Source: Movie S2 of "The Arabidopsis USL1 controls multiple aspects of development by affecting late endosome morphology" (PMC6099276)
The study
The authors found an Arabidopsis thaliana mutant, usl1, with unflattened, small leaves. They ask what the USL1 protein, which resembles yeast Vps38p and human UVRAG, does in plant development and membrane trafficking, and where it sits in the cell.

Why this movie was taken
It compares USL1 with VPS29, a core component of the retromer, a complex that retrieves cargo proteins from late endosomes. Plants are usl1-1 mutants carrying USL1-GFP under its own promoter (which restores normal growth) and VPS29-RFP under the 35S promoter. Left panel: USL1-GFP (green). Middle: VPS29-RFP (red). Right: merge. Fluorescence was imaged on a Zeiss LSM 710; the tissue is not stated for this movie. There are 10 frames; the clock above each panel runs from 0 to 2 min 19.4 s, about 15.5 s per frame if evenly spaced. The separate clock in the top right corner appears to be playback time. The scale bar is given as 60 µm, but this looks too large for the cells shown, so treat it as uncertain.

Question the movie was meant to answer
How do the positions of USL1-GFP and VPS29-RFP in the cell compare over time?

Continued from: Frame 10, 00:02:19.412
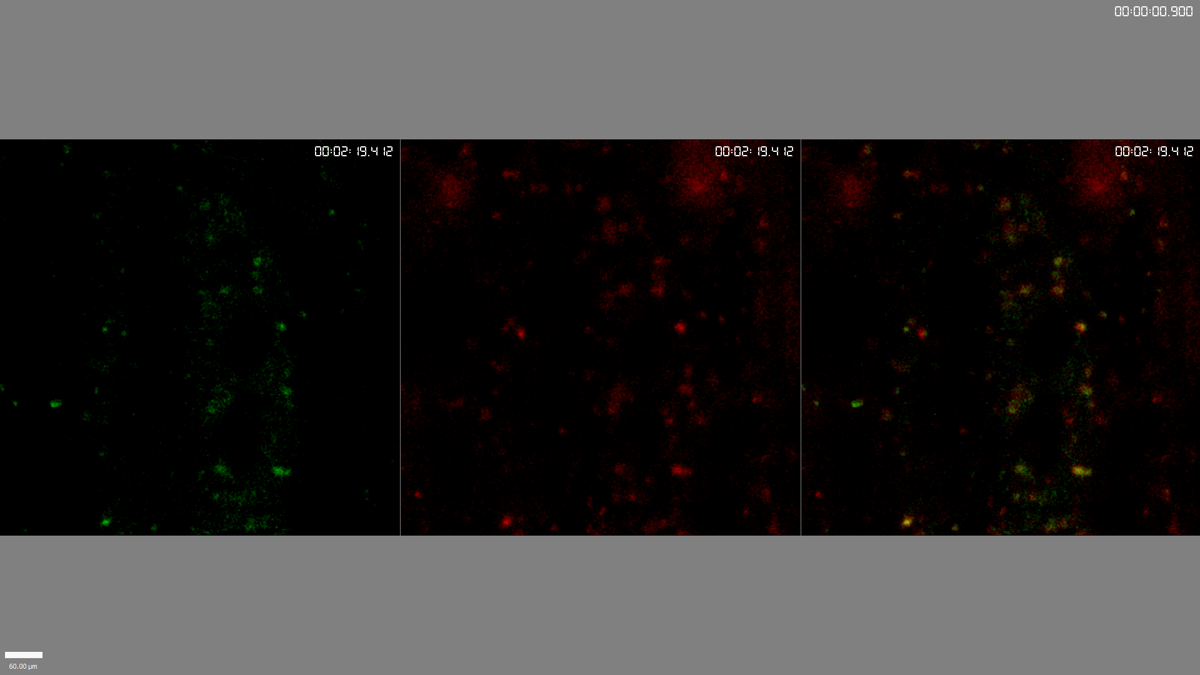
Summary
Late endosomes decide whether cargo goes to the vacuole or is retrieved by retromer, which includes VPS29. Arabidopsis VPS38 joins a complex that makes the endosomal lipid PI3P (PMC6016017), so USL1 probably helps prepare the same membranes, though this movie does not test that function. At 0 s, both proteins mark many small bodies in the thin cytoplasm, and USL1 also shows a haze. Between 0 and 77 s, the bright shared body on the strand-side edge stays put, while bodies along the strand between a vacuole and the probable nucleus fade one after another. Over the first 93 s, a shared body on the opposite edge and one of the pair below it brighten severalfold in both signals; these and a body near the cell's lower corner keep both proteins to the end. About half of the initially shared bodies are still detected in place at 62 s and about a tenth at 139 s. Fading on one side with brightening on the other points to focal drift, with bleaching probably adding to it. No shared body was followed over a long journey.

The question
The movie answers partly. USL1 and VPS29 overlap extensively but incompletely: roughly half to 60% of the brighter bodies carry both throughout, against a few percent expected by chance. Several bodies carry both in nearly fixed positions from 0 to 139 s, making chance passing unlikely for those. Other bodies are dominated by one protein, so the compartments are not identical in composition. In the companion movie, USL1 overlaps the late-endosome marker RABF2a more fully, on nearly nine in ten USL1 bodies, though in a different sample and marker. Joint travel is unresolved, because the bodies that could be followed scarcely moved and 15 s sampling cannot link faster ones. Overlap at this resolution shows neither direct binding nor USL1-dependent retromer recruitment.

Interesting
First, USL1-rich bodies with little VPS29 appear in neighbouring tissue at 15 and 139 s, and a USL1-rich and a VPS29-rich body lie side by side in the central cell from 93 s. The first could be endosomes before retromer recruitment, or another compartment; in other work some VPS29 lies at the trans-Golgi network and Golgi (PMC11397296). Confidence is low to moderate, given weak signals; faster imaging with markers for PI3P, the trans-Golgi network and late endosomes would test this.

Second, the strand's row of shared bodies fades piecemeal: its middle body loses USL1 by 31 s, and the last is nearly gone by 108 s. The haze of the adjoining probable nucleus fades over the same period, so the optical section leaving this region is likelier than withdrawal of the strand. Confidence is moderate; rapid z-stacks with tonoplast, nuclear and actin markers would separate these.

Third, rounded, diffuse VPS29-channel patches in neighbouring tissue keep most of their signal to 139 s with little USL1, while nearby bodies fade. They could be nuclei containing cleaved RFP or VPS29-RFP, out-of-focus cytoplasm, or autofluorescence. Confidence in their identity is low; a nuclear marker, unlabelled controls and an immunoblot for free RFP would help.

